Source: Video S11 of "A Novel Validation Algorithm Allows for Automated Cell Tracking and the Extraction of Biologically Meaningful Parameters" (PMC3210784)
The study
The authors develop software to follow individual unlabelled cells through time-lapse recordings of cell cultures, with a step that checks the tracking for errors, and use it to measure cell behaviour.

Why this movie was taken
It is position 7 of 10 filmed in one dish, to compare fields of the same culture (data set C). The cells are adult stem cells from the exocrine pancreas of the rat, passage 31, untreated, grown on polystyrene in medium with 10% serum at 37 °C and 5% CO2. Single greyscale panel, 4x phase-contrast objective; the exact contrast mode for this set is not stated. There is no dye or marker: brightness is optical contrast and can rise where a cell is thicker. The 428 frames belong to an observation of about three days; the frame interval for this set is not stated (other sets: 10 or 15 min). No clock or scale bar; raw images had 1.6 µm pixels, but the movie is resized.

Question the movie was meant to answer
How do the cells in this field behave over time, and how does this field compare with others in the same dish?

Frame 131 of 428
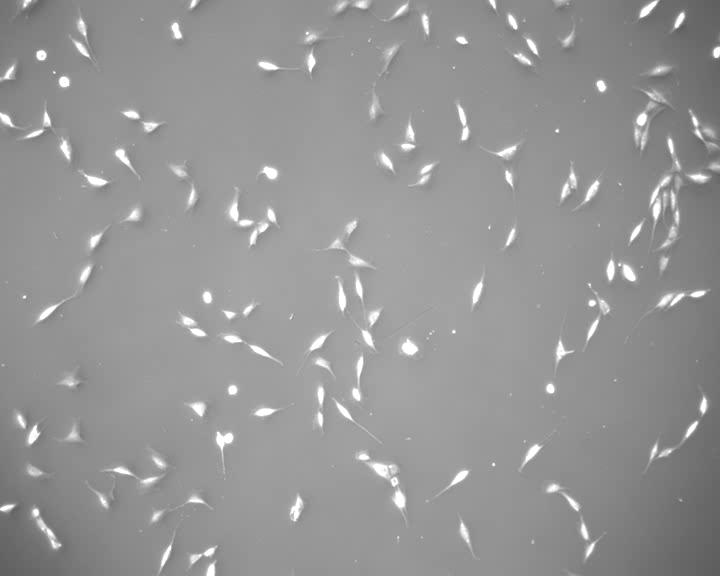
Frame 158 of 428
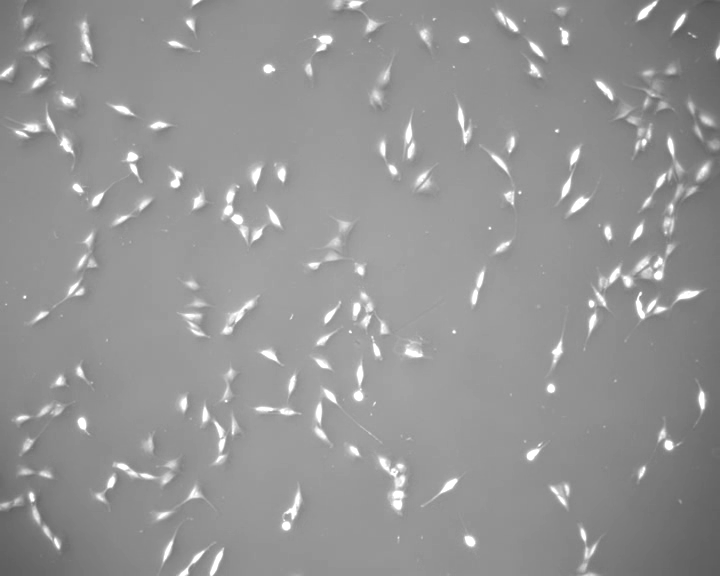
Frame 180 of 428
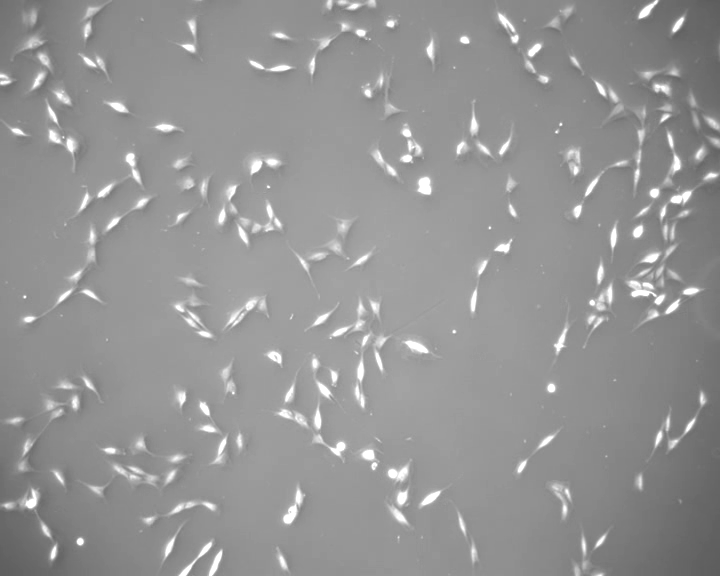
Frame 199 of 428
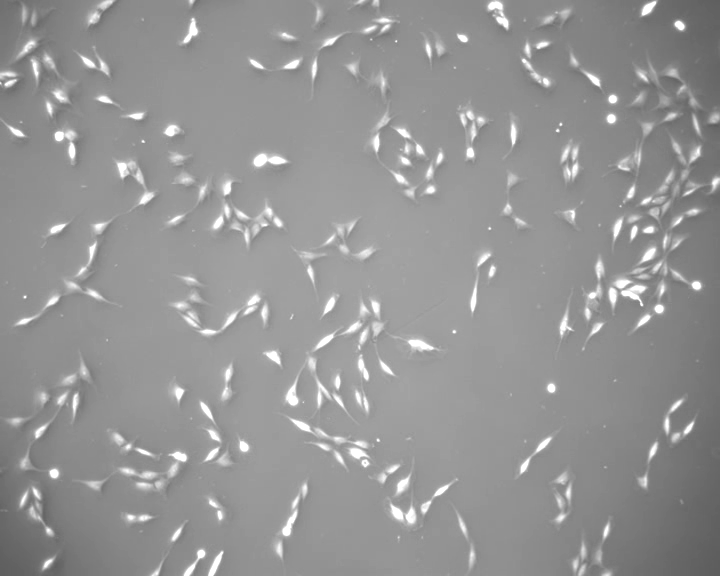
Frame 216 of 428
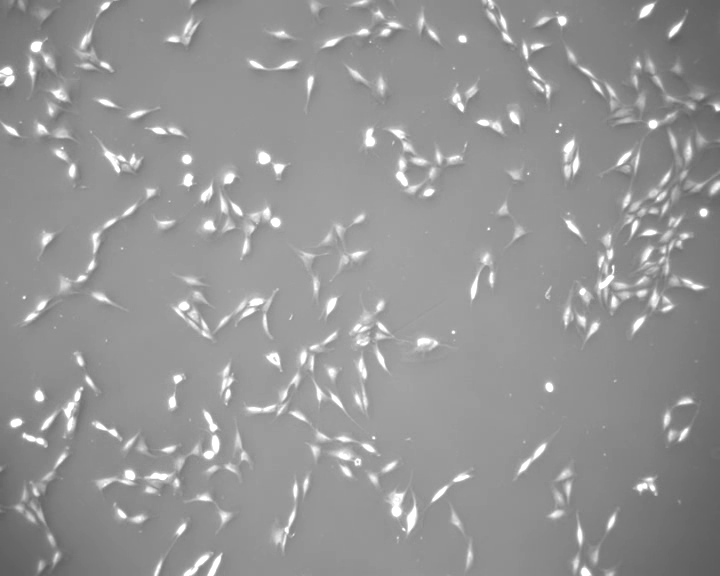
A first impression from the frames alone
One large cell rounds for hours twice, a day or more apart, and respreads single each time. The cell is rounded at about 110-145 and again at about 351-393, while most cells round and split within a few frames. No daughters are visible, and the field doubles about four times meanwhile. Repeated mitotic arrest and slippage in an increasingly polyploid cell would explain it, and slippage is known from other cultured cells. The unusual part is seeing it twice, untreated, in one cell that survives. No chromosomes are visible, so loosened adhesion or a non-mitotic delay remains possible.

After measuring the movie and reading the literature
One large cell rounds up twice without dividing
One unusually large rat pancreatic cell balled up for about 40 frames on two occasions and flattened again each time as a single cell, but whether these were failed divisions cannot be seen, and one ordinary cell in the same dish rounded as long and then divided normally soon afterwards.

What is seen: one large cell at the edge of the bare gap rounds for about 40 frames twice, and in 2 of 2 exits flattens again as one cell. It is followed from frame 1 to 428 and was more than twice the field's median area at the start. It never visibly divides while the field multiplies several-fold. Ordinary roundings are short: the 95th percentile of all round tracks is 5 frames.

What is untested: the cause. Deciding whether these were failed divisions needs a view of the chromatin, and the round cell is saturated white. Shape gives a split answer. Episode 1 is slow, blebby and fringed, with a rounding lag of 22 frames against a median of 2, though still inside the 95th percentile of 27. Episode 2 has a lag of only 3 frames and is nearly a perfect sphere, as an arrested mitosis would be.

Other positions of the dish help, within limits. In position 6 one normal-sized cell is round for about 40 frames, spreads as one cell, and less than 25 frames later rounds sharply and divides. That is too soon for slippage followed by a whole cycle. A second cell, in position 8, probably does the same. Neither is large, so they show only that long rounding in this dish is not a safe sign of mitosis. One cell in position 1 rounds and respreads single. In position 4 a large flat cell may round twice about 19 frames apart, too close for a cell cycle, but I saw only spaced frames and did not track its identity. Against my reading, a large cell in position 4 and a flat cell in position 6 round and respread single just as slippage would predict.

I put interphase contraction of a large non-dividing cell at about 50%, slippage in both episodes at about 22%, and a mixed account, with only episode 2 mitotic, at about 15%. Two unequal lobes at 422-427 could be two nuclei, a late division or an overlapping cell; the film ends there.

The source paper does not report this in what I read. Only Figure 3 was opened; the one figure for this data set, S1, was not available. Drug-free slippage is known under oncogenic Ras, repeated endoreplication in drug-treated giant cells, and interphase rounding after partial de-adhesion. What remains new is a single described case without a mechanism, so interest is modest.

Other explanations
1. Mitotic arrest and slippage in both episodes (about 22%). For: single exits, large size, spacing, spherical episode 2; S10 (302,335) rounds fast (lag 2) and respreads single, and S8 (559,363) exits with a lobed body. Against: episode 1 form and slow onset; at least one long rounding in this dish was not slippage followed by a full cycle; rounded area grew only about 1.2-fold (weak, saturated).
2. Mixed: episode 1 non-mitotic, episode 2 a true arrest with slippage (about 15%). For: the two episodes differ in shape and onset. Against: similar lengths.
3. Cytokinesis failure after delayed mitosis (about 8%). For: two unequal lobes at 422-427. Against: no furrow at either exit.
4. Injury or incomplete apoptosis with recovery (about 3%). For: blebs and beaded tail in episode 1. Against: survival to frame 428.
5. Identity swap or missed daughter (under 2%). Against: isolated and found in every frame sampled; the neighbour that divides at 265-270 touches it and its near daughter leaves.
An engulfed or overlying small cell could explain only the late lobes; untested.

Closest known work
Nearest by the first reader's mechanism: PMC4562906 (opened at passages), spontaneous drug-free prolonged mitotic arrest and slippage in H-RasV12-expressing primary human fibroblasts, giving surviving multinucleate senescent cells. Same: long rounding, single exit, survival. Different: oncogene-induced, nuclear marker, not seen in controls, no repeat in one cell in the passages read.
Nearest to the favoured explanation: PMC10165398 (opened at passages), interphase rounding after partial de-adhesion, with retraction fibres and respreading. Different: Accutase-induced, about 15 min, HeLa.
PMC5177773 (opened at passages): two rounds of endoreplication without division in a giant cell after paclitaxel, with reporters.
PMC9960874 (opened at passages): repeated slippage giving giant cells after doxorubicin, population DNA measures.
PMC13672370 (opened at passages): routes to genome doubling including slippage.
PMC3742022 (opened at passages): time-lapse of the same kind of rat cells; no such behaviour in the passages read.
PMC3004957 (abstract opening only): mitosis block and endoreplication in keratinocytes.
What is left as new: only the description of one untreated cell doing it twice; no mechanism.

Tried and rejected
Missed daughter or wrong cell: not supported by tracking. Duplicate frames: none. Fusion with the neighbour at 265-280: its near daughter touches, then leaves. Brightness as a mitosis test: useless, thick cells saturate. Circularity lag: 22 frames for episode 1 but 3 for episode 2; short-rounding 95th percentile 27, and a lag was obtained for only 259 of 541 short tracks, so it is supporting evidence only. Long round tracks (15, 6, 4, 9, 10, 5 in S11, S10, S12, S5, S8, S13) include debris and floating cells, so they are not a rate of single-exit rounding. Not done: tracking the possible S8 repeat frame by frame; opening the other four positions.

